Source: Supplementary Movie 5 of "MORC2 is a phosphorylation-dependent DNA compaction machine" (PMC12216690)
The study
The authors purify full-length human MORC2, an ATPase linked to chromatin remodelling, from insect cells and test how it acts on DNA in vitro, and what ATP and phosphorylation of its C-terminal domain do in this.

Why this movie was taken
It is a cell-free single-molecule assay with wild-type MORC2. A 48.5-kbp lambda DNA with biotin at both ends is tethered to a PEG-coated, streptavidin-treated glass surface and stained with Sytox Orange (shown in grey; brighter means more DNA signal). MORC2 carries no fluorescent label, so only DNA is seen. Flow is applied in the plane of the surface, from the side, so that the DNA between its two anchors is pushed out and its form can be seen. Excitation is 561 nm in HILO mode, with a 100x lens. In this assay MORC2 is generally used at 50 nM. Single panel; the printed clock runs from 00:00 to 02:12, apparently minutes:seconds. The flow direction and the scale are not given.

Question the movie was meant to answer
Does the shape of the DNA, or the distribution of signal along it, change over time with MORC2 under side flow, and if so, in what form?

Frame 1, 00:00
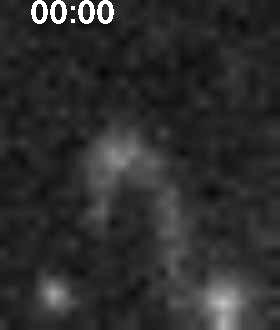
The system is a single 48.5-kbp lambda DNA molecule held to the surface by its two biotinylated ends, with MORC2 as the protein that may reshape it. MORC2 is a GHKL-type ATPase that acts in HUSH-linked gene silencing; in other work, ATP binding brings its N-terminal domains together as a dimer, and related MORC proteins trap and compact DNA loops. The assay asks whether MORC2 can gather naked DNA without other chromatin factors. Sytox Orange reports only DNA, so unlabelled MORC2 must be inferred from any local concentration of DNA or shortening of the loop.

At this point the DNA is still an open, extended loop. Side flow bows its slack into an arch with two separate arms, so the flow probably runs from the anchors toward the apex. The feet fade out, and the two bright spots near the base could be anchor sites or other DNA, so I cannot place the tethers firmly. The DNA signal is strongest at the apex, slightly toward one arm, but it is broad rather than a compact focus. Tension along a flow-bowed DNA is lowest near its apex, where the chain coils and fluctuates more, so this enrichment alone does not show compaction. Early MORC2 action is also possible, since the frame does not show when protein arrived.

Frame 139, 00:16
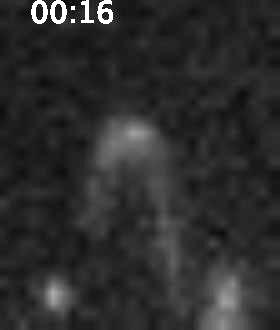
The DNA remains an open, flexible loop, and MORC2 has not yet produced lasting compaction. The apex moves in and out by several percent of the loop's reach from one moment to the next, with no trend over these 16 seconds: it is farther out at 00:02, back at 00:03, out again at 00:04 and drawn in at 00:10 and 00:12. Loss of free contour into a compacted cluster should pull the apex back and keep it there, so these reversals point to a slack chain fluctuating under flow.

The DNA at the apex changes shape within about half a second: it gathers into a short crescent at 00:11, looks faint and spread at 00:12, forms a broad arch again later at 00:12 and shows a small brighter spot on its crown at 00:16. The fixed spot near the base fades with the loop around 00:12, so that dimming is a focus or illumination change and not DNA being lost. Such fast reversals fit thermal motion of the low-tension segment. MORC2 may already be bound or forming brief bridges, but unlabelled protein would not show. The 00:16 spot would count as a compaction seed only if it persists and gains DNA while the arms shorten.

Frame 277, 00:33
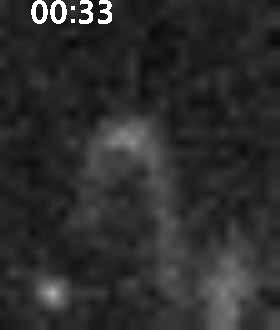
The DNA stays an open, flexible loop, and MORC2 has still not produced compaction that lasts. The small spot at the apex at 00:16 does not become a stable seed. The DNA-rich segment is a short crescent at 00:22, spreads by 00:24, gathers into a pointed peak at 00:27, then broadens again by 00:30.

The loop shortens slightly at 00:19 to 00:22, but by 00:24 the apex is back near its earlier reach, and it remains close to it at 00:33. Contour locked into a cluster would not be returned so easily, so this dip fits thermal motion or a small change in flow; a weak MORC2 bridge that formed and broke is possible but not needed.

Both arms remain separate, so no bridge has visibly zipped them together. MORC2 may be binding without enough DNA-DNA contacts to hold a cluster against flow, or may not yet have bound in number.

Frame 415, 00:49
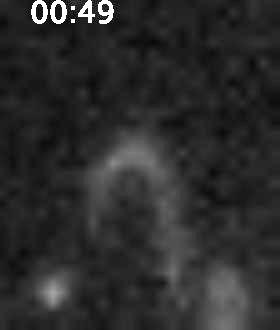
The DNA still forms an open loop, and its apex gathers DNA only briefly. At 00:36 the apex holds its most compact focus so far, but this spreads by 00:38. Patches at 00:41 and a broad cap at 00:44 give way to a thin arch without a dominant focus at 00:47, and a smooth arch remains at 00:49. Slack coiling and uncoiling at low tension could explain this; short-lived MORC2 bridges that fail under flow drag could too, and DNA signal alone cannot separate them.

The loop is now slightly shorter than at 00:33, though its apex moved partly outward again at 00:47. If MORC2 is starting to take up contour, this retreat should continue; for now it could be fluctuation.

Near the base, the spot beside the fainter arm stays compact and fixed, like an anchored or surface-stuck DNA. The signal on the opposite side changes shape, so it probably includes mobile DNA and is a less secure tether marker.

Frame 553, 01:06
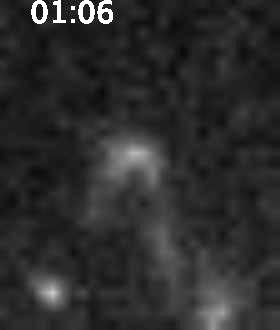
The DNA still coils and uncoils freely at the apex, and MORC2 has not made it hold more contour there than before. The slack gathers into a cap around 00:53, opens to an arch at 00:54 to 00:56, packs into a dense cap at 01:00, spreads by 01:01 to 01:02, looks diffuse at 01:04 and shows a bright crown at 01:06. Each gathering lasts well under a second or two, and the apex carries on average about a fifth of the loop's DNA signal, the same share as since the start. Slack coiling in the low-tension segment accounts for this; weak MORC2 bridges that break at once are possible but not required.

The loop's average reach is also unchanged, so no measurable contour is being locked away. Around 01:00 the arms blur together just below the apex, but a gap is open again by 01:01 to 01:02, arguing against lasting zipping.

The patch on the fuller arm at 00:52 is probably mobile DNA from near the base overlapping it, because the separate basal signal disappears then and returns soon after. It is not good evidence for a second cluster.

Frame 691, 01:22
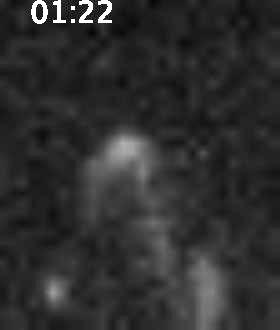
The DNA still has its slack free to move, and MORC2 has not locked a measurable length of it into a cluster. The crown of 01:06 opens into a broad arch by 01:08 to 01:09, the apex gathers into a cap at 01:11 and the loop is a wide smooth arch again at 01:15.

Twice the apex DNA packs into a tight, bright focus, at 01:16 and at 01:21. These are the most compact states so far, and at 01:21 the loop briefly looks like a tent with a bright tip. Each is gone at the next look, about a quarter of a second later, when the apex is a loose arch. Chance coiling at low tension could produce this, perhaps seen end-on; they could also be MORC2 bridges too few to survive the drag. In either case they are not a stable seed. Averaged over the interval, the apex's share of DNA and the loop's reach stay as they were.

Near the fuller arm, the basal DNA alternately contracts and stretches roughly along the flow, sometimes meeting that arm's foot. It moves independently of the loop's apex, so it is probably a neighbouring tethered molecule overlapping the foot.

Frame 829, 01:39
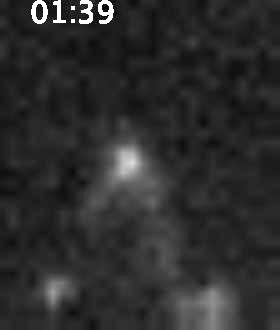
The DNA collapses abruptly into a compact apical cluster, the first lasting change in the loop and the behaviour expected if MORC2 bridges its slack. Until 01:34 the slack still moves freely, with the apex reaching outward at 01:24, forming an open arch at 01:28, gathering loosely at 01:30 and arching again at 01:34. Then, between two looks about a quarter of a second apart (01:34 to 01:35), the open arch becomes a bright, tight focus. Over the next half-second the apex is dragged toward the base by about a fifth of the loop's reach, farther than any earlier one-second average, before it rebounds partway. The focus is still there at 01:39, with the two arms diverging from it like a tent.

The apex now holds about 30% of the loop's DNA signal instead of about a fifth, in roughly half the area. The fixed spot and the basal DNA do not change at that moment, so a stop in flow or a focus shift is unlikely. A coil seen end-on would not last four seconds when earlier coils dissolved within about half a second. The suddenness suggests a cooperative step: coils that happened to meet at low tension were probably bridged at many points at once, either by MORC2 already on the DNA or by a MORC2 assembly arriving from solution.

The basal DNA keeps its signal and extent while the loop shortens, so it is probably a neighbouring molecule overlapping the fuller arm's foot.

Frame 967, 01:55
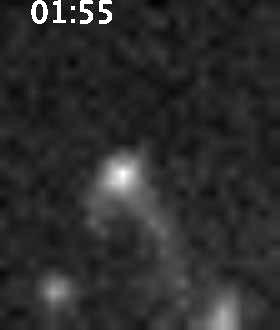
The DNA keeps its compact apical cluster, now about 20 seconds old, which makes protein bridging by MORC2 much more likely than chance coiling. The focus is present almost continuously, whereas every earlier focus dissolved within about half a second. At 01:47 it is drawn out along the fainter arm and at 01:54 it loosens into a faint cap, but both times it is compact again within about half a second. It behaves like a deformable assembly in which enough contacts survive to pull the DNA back together.

The loop is shortened as well: its average reach is about 15% less than before the collapse, beyond the slow variation seen in the open loop. Its apical share of DNA stays near 30%, so the collapse captured most of this DNA in one step and little has been added since. The two arms diverge from the focus and stay separate, so compaction is local rather than zipping along the loop.

A long wait followed by a sudden cluster suggests nucleation. Bacterial SMC behaves comparably in other work, with a lag between protein arrival and DNA condensation by clusters, and DNA-bridging proteins compact first where tension is lowest [PMC4725763]. The DNA signal cannot show whether ATP hydrolysis contributes.

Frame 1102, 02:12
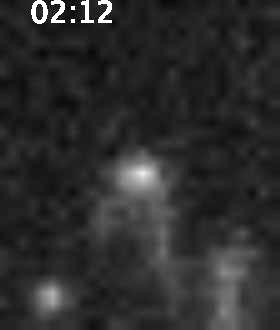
MORC2 probably still holds the apical DNA cluster, now about 37 seconds old, and the loop goes on shortening slightly. The apex fluctuates strongly, dipping toward the base at 02:01 and deeper at 02:05, but its average position lies closer to the base than in the previous interval, leaving the loop about a fifth shorter than when it was open. The cluster's share of the DNA rises only slightly, so any further uptake is slow compared with the sudden collapse, and the retreat has levelled off in the last ten seconds.

The focus stays compact nearly throughout. At 02:04 and again at 02:06, as the apex swings outward, it stretches or broadens for a moment, and each time it is tight again within about half a second. Unlike the early caps, it does not open into a smooth arch, so some contacts probably survive while others yield to drag and re-form.

The arms remain separate, so compaction is still local. Persistent coiling without protein is now unlikely, because the open loop never kept a focus in more than 90 seconds under apparently the same flow, although there is no protein-free control in this movie. The neighbouring DNA beside the fuller arm keeps stretching and recoiling at the base and forms no lasting focus in view.

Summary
MORC2 appears to gather DNA locally at the slack apex of a flow-bowed, doubly tethered lambda DNA, in one abrupt step. Sytox Orange reports only the DNA, so MORC2's part is inferred. From 00:00 to 01:34 the DNA is an open loop whose low-tension apex coils and uncoils within about half a second. Brief foci (00:36, 01:16, 01:21) dissolve almost at once, and neither the apex's share of DNA, about a fifth, nor the loop's average reach changes appreciably; any MORC2 bridges at this stage are too few or too weak to last. Between 01:34 and 01:35 the arch collapses within about a quarter of a second into a compact focus that holds about 30% of the loop's DNA signal, and the apex is pulled toward the base. The focus then persists to 02:12. It loosens only momentarily (01:47, 01:54, 02:06), while the loop shortens slowly and ends about a fifth shorter in average reach. The two arms stay separate. The likely mechanism is cooperative joining of DNA segments by MORC2 where low tension lets them meet, with contacts that break and re-form.

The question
Yes, in form: the DNA changes from an open arch with diffuse, shifting apical signal (00:00, 00:33, 01:06) to a shorter loop capped by one compact, DNA-rich cluster (01:35 to 02:12). The change is a sudden step followed by slow further shortening, without zipping of the arms. The movie answers the question largely. The redistribution of DNA is clear and lasts about 37 seconds, and the same molecule's open state serves as an internal comparison. Attribution to MORC2 is still indirect: the protein is unlabelled, its arrival time is unknown, and no protein-free DNA under the same flow is shown. Companion movies without side flow support it. Wild-type MORC2 makes compact foci that merge within about 40 seconds, whereas the fragments 1–603 and 604–1,032 show only transient accumulations and leave the DNA extended for nearly five minutes. This movie does not reveal whether ATP or phosphorylation matters.

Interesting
1. A lasting cluster appears only after about 95 seconds, and then within about a quarter of a second. This could reflect nucleation, with several MORC2 molecules needed before contacts outlast drag, or capture of a MORC2 assembly from solution. Confidence in the sudden step is high and in the cause low to moderate, from one molecule. Lag times across many DNAs and MORC2 concentrations, with labelled MORC2 to show whether protein builds up before the collapse or lands with it, would test it.

2. The cluster stretches or loosens and regathers within about half a second (01:47, 01:54, 02:06) without opening fully, suggesting deformable contacts, some of which may exchange, rather than a rigid clamp. Confidence is moderate for the shape changes and low for the cause, since focus and orientation also alter the signal. Flow steps, a high-salt wash or FRAP of labelled MORC2 would help, as would ATPase-dead mutants or ATP analogues.

3. The mobile DNA beside the fuller arm keeps its signal and extent when the loop collapses and moves independently of it, so it is probably a neighbouring molecule, and its visible part forms no lasting focus. Clustering may therefore be stochastic or depend on slack. Confidence is low to moderate, because part of this DNA lies out of view. Mapping the tethers by reversing flow, then varying end-to-end distance, would test this.

